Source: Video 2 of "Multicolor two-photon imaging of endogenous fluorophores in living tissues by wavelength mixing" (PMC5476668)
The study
The authors mix two synchronised pulsed laser beams (760 and 1041 nm, giving an extra equivalent two-photon excitation at 879 nm) to excite blue, green and red natural fluorophores at the same time, and test this in cells, reconstructed skin, C. elegans and zebrafish embryos.

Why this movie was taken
It follows the natural fluorescence of a live wild-type (TU) zebrafish embryo during early cleavage and later stages, including its dividing cells and yolk. No dye or transgene is used; embryos were kept in their chorions in 1% agarose. One panel, apparently the merged channels: blue (about 466 nm emission, mainly NAD(P)H expected), green (about 550 nm, FAD and other green emitters) and red (about 650 nm, red emitters not firmly identified). Second harmonic signal was also recorded in such experiments; whether it is included here is unsure. One image every 2 min; printed clock 0 to 118 min. The scale bar length is not stated.

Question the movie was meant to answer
How is endogenous fluorescence of each colour distributed in the cells and yolk, and does it change over time?

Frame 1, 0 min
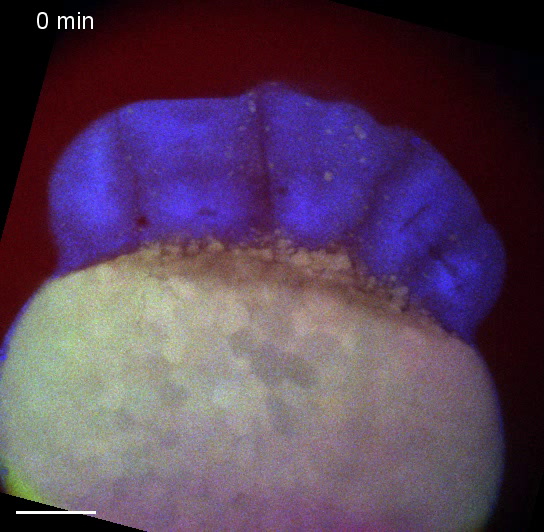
This is a zebrafish embryo in early cleavage, with a cap of large blastomeres sitting on a single yolk mass. Cleavage is meroblastic: furrows cut the cap but not the yolk, and in early stages the lower or marginal blastomeres remain open to the yolk cytoplasm. In embryos at 28.5 °C, maternal stores drive near-synchronous divisions about every 15 min, with almost no growth, so cells should halve in volume each cycle.

Four or five blastomeres cross this optical section, which suggests roughly the 8- to 32-cell stage, though one plane cannot give the count. Their cytoplasm emits mainly in the NAD(P)H channel, as expected from metabolically active, mitochondria-rich cytoplasm, and dims along the cell borders. Narrow dark slits inside brighter cytoplasm in several cells are probably chromosome plates or compact nuclei, which exclude mitochondria; if so, these cells are in or near mitosis. The yolk emits in all three channels, probably from stored proteins, lipids and associated pigments. Small yolk-like granules line the cell–yolk boundary, and a few lie within the blastomeres, perhaps carried in by cytoplasmic streaming.

The experiment asks whether these natural signals stay partitioned between cells and yolk, and whether they change as the cells divide.

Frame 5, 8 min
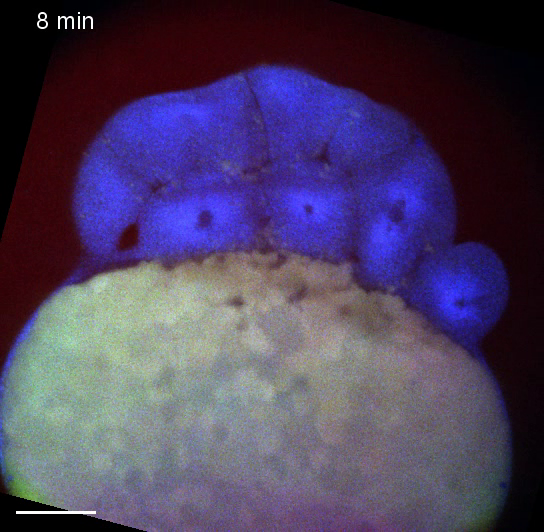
The blastomeres are leaving mitosis and completing cytokinesis. The thin slits in the inner cells have become compact, rounded bodies, which supports the earlier reading of condensed chromosomes that are now reforming nuclei. NAD(P)H-channel emission is concentrated around them, probably because astral microtubules gather mitochondria there. The outermost marginal cell still holds a narrow slit, so it may lag or be cut at a different angle.

A boundary parallel to the yolk, barely visible at first, sharpened by 4 min and now separates an upper from a lower tier. If this is a true horizontal cleavage rather than an oblique view, the embryo is nearer the 32- to 64-cell transition than I first suggested.

The cap has become narrower and taller as the cells round, probably through cortical tension, and one marginal cell bulges outward. A fluid-filled gap between two blastomeres widened until about 4 min, then narrowed, perhaps as renewed adhesion drew them together. Cells and yolk keep their distinct emission.

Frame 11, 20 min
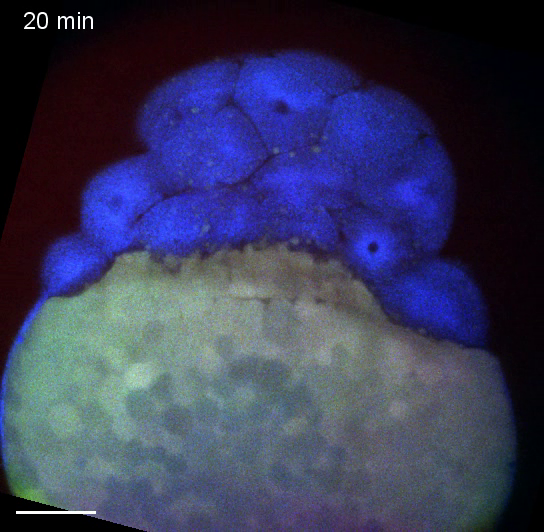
The blastomeres go through another mitosis and cytokinesis, and the cap becomes a stack of smaller cells. The clearest case is a lower cell beside the outermost marginal blastomere. By 12 min its compact nucleus has given way to a long dark zone with broadened ends, probably a spindle excluding mitochondria, with chromosome sets separating. By 14 min two daughters lie along that axis, one above the other, so this division adds depth rather than breadth. The lower daughter has a compact round nucleus by 20 min, ringed by strong NAD(P)H-channel emission. A large upper cell on the opposite flank seems to divide slightly later.

Cell shape cycles too: the cap's outline smooths at 10–12 min, without any loss of height, then the cells round up and the clefts between them deepen from 14 to 20 min, probably as cortical tension outweighs adhesion. The yolk surface is also smoothest on both sides of the division's start, at about 12 min. The tier boundary persists, supporting a true horizontal cleavage. At the margin, a small cell bulges from the yolk edge, though its closure is unresolved. Cell and yolk emission stay partitioned.

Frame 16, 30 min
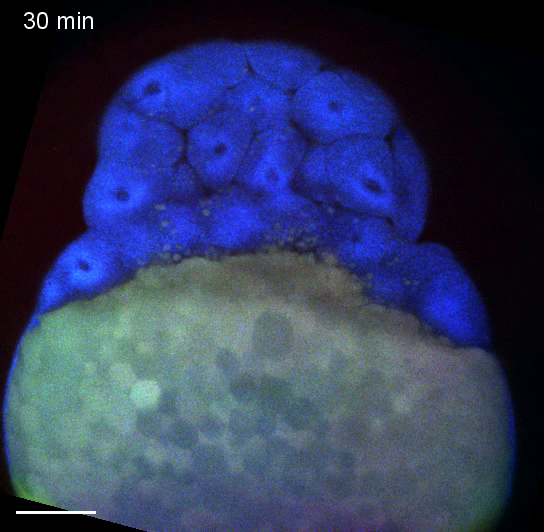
The blastomeres complete another round of division, about 14 min after the last, close to the usual interval at 28.5 °C. The cap smooths into a dome by 24–26 min, as it did at 10–12 min, then new boundaries and clefts appear from 28 min and the cells round up. Repeating this sequence strengthens the link between cell shape and the cell cycle, probably through cyclic changes in cortical actomyosin and adhesion.

In the flank cell above the margin, a large two-lobed nucleus at 22 min narrows to a slit by 26 min, with bright NAD(P)H-channel cytoplasm on both sides, suggesting mitochondria gathered around spindle poles. By 30 min many smaller cells hold compact nuclei ringed by bright cytoplasm, probably newly re-formed. Exact sister pairs are uncertain in one plane.

The yolk surface also smooths, then roughens, so it may respond to the cap's tension cycle. More yolk-like granules now lie in the lowest cytoplasm, perhaps carried by streaming, while bulk yolk and cell emission remain distinct.

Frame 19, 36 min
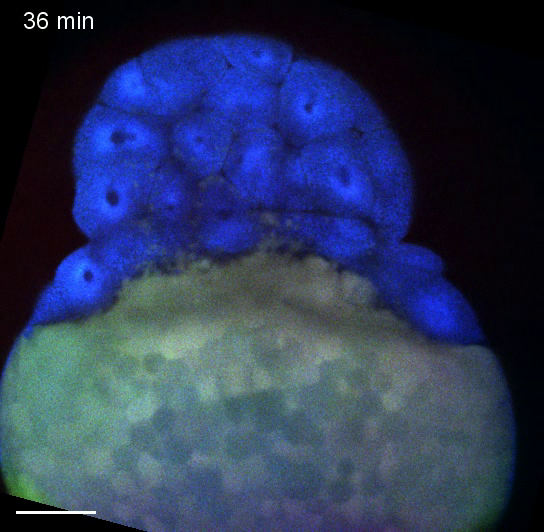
The blastomeres are mostly in the short interphase after the last division, rebuilding nuclei. In the lower flank cell and the neighbouring marginal cell, patchy nuclei become darker, rounder and better defined by 32–36 min. In zebrafish cleavage, chromosomes first form separate micronuclei (karyomeres) that then fuse; a similar process probably acts here. NAD(P)H-channel emission stays strongest around these nuclei, as expected if mitochondria remain gathered there.

The deep blastomeres press together and some inner gaps narrow, but the cells at the cap margin stay rounded, with deep clefts still between them at 36 min, so cortical tension probably has not yet relaxed there. In the upper flank cell, the nucleus fades from 32 min while one bright patch of perinuclear cytoplasm remains. A faint line beside the patch at 36 min could be a new border, but most neighbours are in interphase, so the nucleus has more likely slipped out of the plane than divided. The cap is shifting and different yolk globules are coming into view, so other nuclei and borders may also have entered or left the section.

A boundary above the yolk-side cytoplasm becomes longer and clearer, further separating upper blastomeres from the deepest layer. Yolk-like granules remain concentrated in that layer, with a few higher up, and the bulk cell–yolk emission difference persists.

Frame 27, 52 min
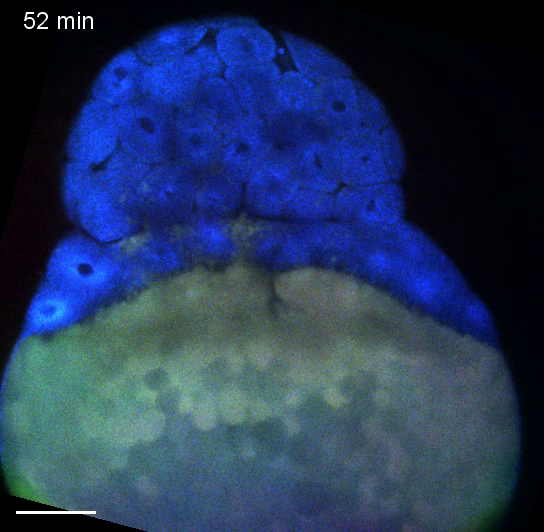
The blastomeres complete another division by about 42 min, roughly 14 min after the last, and approach the next. Interphase nuclei are still distinct in many upper cells at 38 min. By 42 min smaller cells with tiny, irregular nuclei replace them; these nuclei enlarge until 50 min, then several shrink or become patchy by 52 min, probably as envelopes break down and chromosomes condense. The large upper marginal nucleus persists, so synchrony is imperfect.

The marginal nucleus narrows to a faint streak at 38 min. By 50 min two nuclei lie along the yolk margin, plausibly sisters, each ringed by strong NAD(P)H-channel emission. No clear membrane separates them, so cytokinesis may be incomplete or out of plane.

The boundary above the yolk-side layer extends across more of the cap, while the opposite marginal bulge flattens. Fluid-filled spaces open between superficial cells. Granules collect above a cleft deepening in the yolk, perhaps marking a cytoplasmic streaming channel. Bulk cell–yolk emission remains partitioned.

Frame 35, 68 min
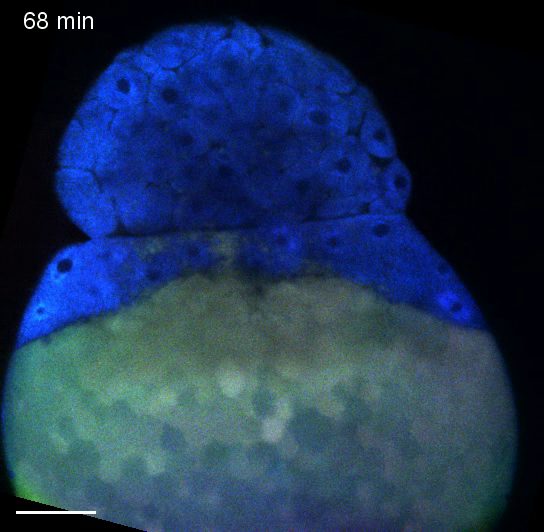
The blastomeres complete another division around 56–60 min, about 14–16 min after the last, then rebuild nuclei while the cells stay small. Those nuclei become rounder and clearer by 62–66 min.

Division is clearest at the yolk margin. The upper of two nuclei elongates at 54–56 min, and by 58–60 min three centres ringed by strong NAD(P)H-channel emission occupy that cytoplasm, so it probably produced two daughters. The surface bulges around them, then smooths by 66 min. By 68 min the lowest nucleus has shrunk while the upper stays large, suggesting staggered entry into the next mitosis, or movement out of plane.

Several nuclei now share the yolk-side layer without visible membranes between them. This resembles a forming yolk syncytial layer, which in zebrafish forms around 2.5 h, near the mid-blastula transition (PMC2873407), although incomplete cytokinesis could look the same.

The deep centre of the cap loses about 40% of its NAD(P)H-channel emission between 56 and 66 min, while one cap flank and the yolk hardly change. A fall in NAD(P)H confined to the core is possible, but light lost on the way through many small cells and gaps is more likely. Yolk-like granules crowd the yolk-side layer at 58–62 min, then thin out by 68 min, perhaps as streaming changes or the section shifts. Bulk cell–yolk emission stays partitioned.

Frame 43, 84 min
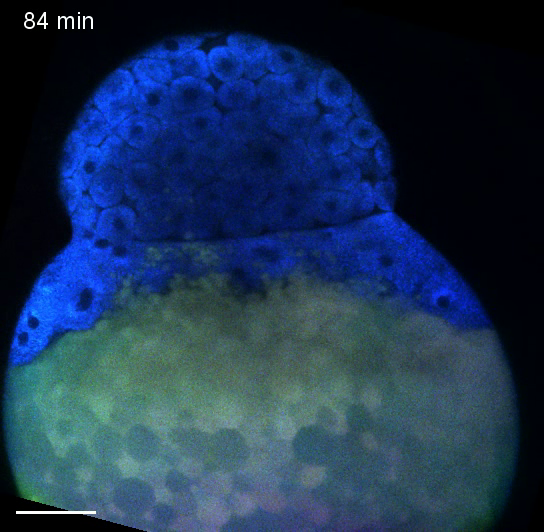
The blastomeres divide again at about 74–76 min, roughly 16 min after the last round. They separate into smaller, rounded cells whose nuclei become distinct by 82–84 min, probably in interphase.

In the yolk-side layer, nuclei turn patchy or angular from 70 min. At 76–78 min several small nuclei appear there, some ringed by strong NAD(P)H-channel emission, and they enlarge by 84 min. Several now share cytoplasm without visible membranes, strengthening the case for a yolk syncytial layer dividing its nuclei without cytokinesis.

At the notched margin, the cleft separating the lowest blastomere from this layer is lost between 70 and 74 min, and three nuclei later lie at that junction. This resembles the collapse of marginal blastomeres that forms the syncytium in zebrafish, though a shifted section could contribute. The opposite boundary stays sharp.

The yolk surface roughens and granules crowd the layer again from 74 min, so both probably follow cell-cycle contractions or streaming. Bulk emission stays partitioned.

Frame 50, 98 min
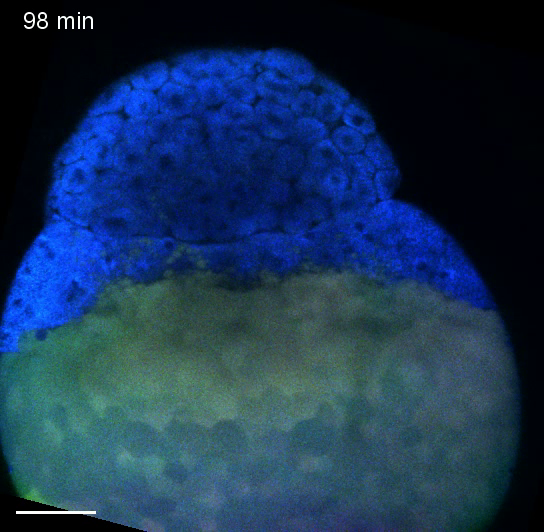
The yolk-side syncytium goes through another nuclear cycle. Beside the notched margin, its nuclei round up and become distinct by 88 min, turn angular from 92 min, and by 98 min break into small, patchy groups without visible new membranes. This suggests mitosis without cytokinesis, about 18–20 min after the last round. The yolk surface smooths at 88–92 min, then roughens and regains granules, again in step with the nuclei.

At the same margin, a dark boundary now reaches the embryo surface between blastomeres and syncytium. The junction nuclei lie on the yolk side, which supports the earlier reading of marginal-cell collapse.

The blastomeres enter another round, but not all together. On the flank away from the notch, broad cells at 90–92 min are replaced by smaller, rounded cells with compact nuclei and open gaps by 98 min, so that side has probably divided. Near the notch and at the top of the cap, many cells keep round nuclei until 96 min. A deep cell above the notch then turns its nucleus into a broad dark bar by 96–98 min, probably chromosomes in mitosis. In other zebrafish embryos, divisions in cycles 8–9 pass as near-synchronous waves and synchrony drops sharply at cycle 10 (PMC13680386), so this stagger fits the approach to the mid-blastula transition. By 98 min the cap is lower. Bulk cell–yolk emission stays partitioned.

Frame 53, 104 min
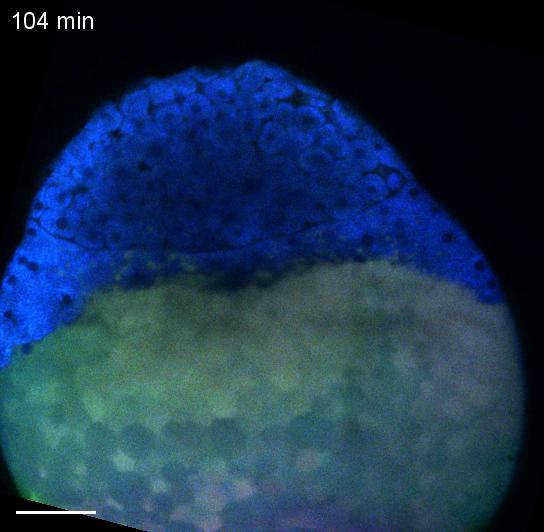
The blastomeres near the notch and at the top of the cap now divide, completing the staggered round that began on the other flank. The deep cell whose nucleus formed a dark bar at 98 min is split by a dark cleft at 100 min, and by 102 min two daughters lie side by side, each with a small nucleus. Higher on this flank, one blastomere rounds up without a visible nucleus at 100 min, then elongates at 102 min, probably in mitosis, while neighbours keep interphase-like nuclei. The round therefore takes about 10 min to cross the cap, which supports weakening synchrony. Fluid-filled spaces open between blastomeres.

The blastoderm also settles onto the yolk cell, turning the embryo from mushroom-shaped to nearly continuous in profile. The cap loses height and widens, and the marginal notch is almost gone by 102 min. This resembles the high-to-oblong/sphere transition in zebrafish, where changes in cell adhesion and surface tension probably draw the two parts together.

The syncytial nuclei, patchy at 98 min, become compact and distinct along both margins by 104 min, as expected if they are re-forming after mitosis. Some nuclei also lie just under the surface, outside the boundary around the deeper blastomeres; they may belong to the external syncytium or to flattened superficial cells. The yolk rises under one side, too unevenly to call doming. Bulk emission stays partitioned.

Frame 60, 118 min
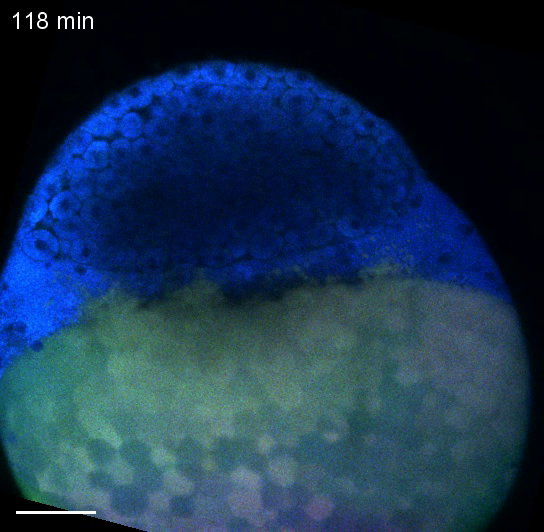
The blastoderm is organising into a smooth outer layer over looser deep cells. By 116–118 min a single row of nucleated cells lines the top, with a boundary beneath it, resembling the enveloping layer that forms in zebrafish blastulae. Below it, flank blastomeres are rounder, with fluid-filled gaps between them. Many have round nuclei ringed by strong NAD(P)H-channel emission at 112–114 min. Some of these nuclei fade by 116–118 min, so a few cells may be entering the next mitosis, but no cap-wide division is seen, which fits longer, less synchronous cycles near the mid-blastula transition.

The yolk surface is smooth until about 112 min, then roughens and regains granules. The syncytial nuclei, distinct until 114 min, become faint or clustered in places by 116–118 min. Together these suggest the next syncytial mitosis, about 20 min after the last, though a shifted section could contribute.

Marginal cells bulge at 110–112 min, then settle, leaving a shallow notch, so the earlier loss of the notch was not permanent. The cap sinks until 108 min, then rises again, while the yolk surface beneath its centre recedes; this is the opposite of doming, or the embryo has tilted in the plane. Cell and yolk emission stay partitioned throughout. The deep blastoderm goes on darkening relative to the outer cells, which probably reflects light loss with depth, not falling NAD(P)H.

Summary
The embryo partitions its cytoplasmic cap into ever smaller cells, while the yolk remains uncleaved. Four or five blastomeres cross the section at 0 min. Rounds of division follow near 14, 28, 42, 56–60 and 74–76 min, and a staggered round crosses the cap at about 94–104 min. The cycle thus starts close to 14 min and lengthens to about 20 min. Cells shrink at each round, yet the yolk-free area in section grows by about a third between 0 and 60 min. Cytoplasm streaming up from the yolk is a likely source, though a shifting section could also contribute. In each early round the cap smooths, cells divide and round up, and nuclei re-form.

By 52 min nuclei lie in a yolk-side layer without clear membranes between them. Apparent collapse of marginal blastomeres at 70–74 min adds nuclei, and later rounds divide nuclei without visible new membranes, as in a yolk syncytial layer. By 94–104 min blastomere synchrony has weakened, as expected near the mid-blastula transition. The notch then becomes shallower, and by 118 min an enveloping-like layer covers looser deep cells. One plane cannot give cell counts or exact stages.

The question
The movie answers distribution fairly clearly, but change over time only partly. Blastomeres and the yolk-side layer emit mainly in the NAD(P)H channel, brightest around nuclei and weak inside them (30 and 52 min). The yolk emits in all three channels, unevenly: one flank is greener, the other relatively redder, and globules differ. This partition persists from 0 to 118 min.

Red emission does fall, in the surrounding medium, cells and yolk, mostly between 0 and 52 min, leaving the yolk relatively greener and bluer. The medium loses red too, here and around a second embryo in the same study, which suggests bleaching or imaging changes rather than development. The deep cap dims from about 58 min, by some 40% within 10 min, while one cap flank and the yolk hardly change. Scattering in the increasingly divided tissue is the likely cause. The merge cannot identify fluorophores or quantify metabolism.

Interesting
First, cap shape and the yolk surface cycle together. Both are smoothest at about 12, 26, 40 and 54 min, just before each division, and the yolk is smooth again near 70, 88–92 and 108–112 min; its rhythm slows as the cell cycle does. A shared cell-cycle signal may drive contraction and streaming. I am fairly confident of the rhythm, less of its cause, because pushing by the cells could also move the yolk. Volumetric imaging with an actomyosin reporter, plus Cdk1 or myosin inhibition, would test it.

Second, NAD(P)H-channel emission forms strong rings around nuclei, especially in the marginal cytoplasm at 30–52 min. Mitochondria gathered by microtubules are likely; a locally different redox state is possible. The rings are clear, their cause is not. A mitochondrial reporter, NAD(P)H lifetime imaging and brief nocodazole treatment would separate these.

Third, yolk globules fall into brighter and dimmer, bluer types, clear at 30 and 118 min. They may differ in protein, lipid or pigment content. The difference is clear, its meaning uncertain because the section shifts. Spectral imaging with lipid dyes, or Raman microscopy, would test it.

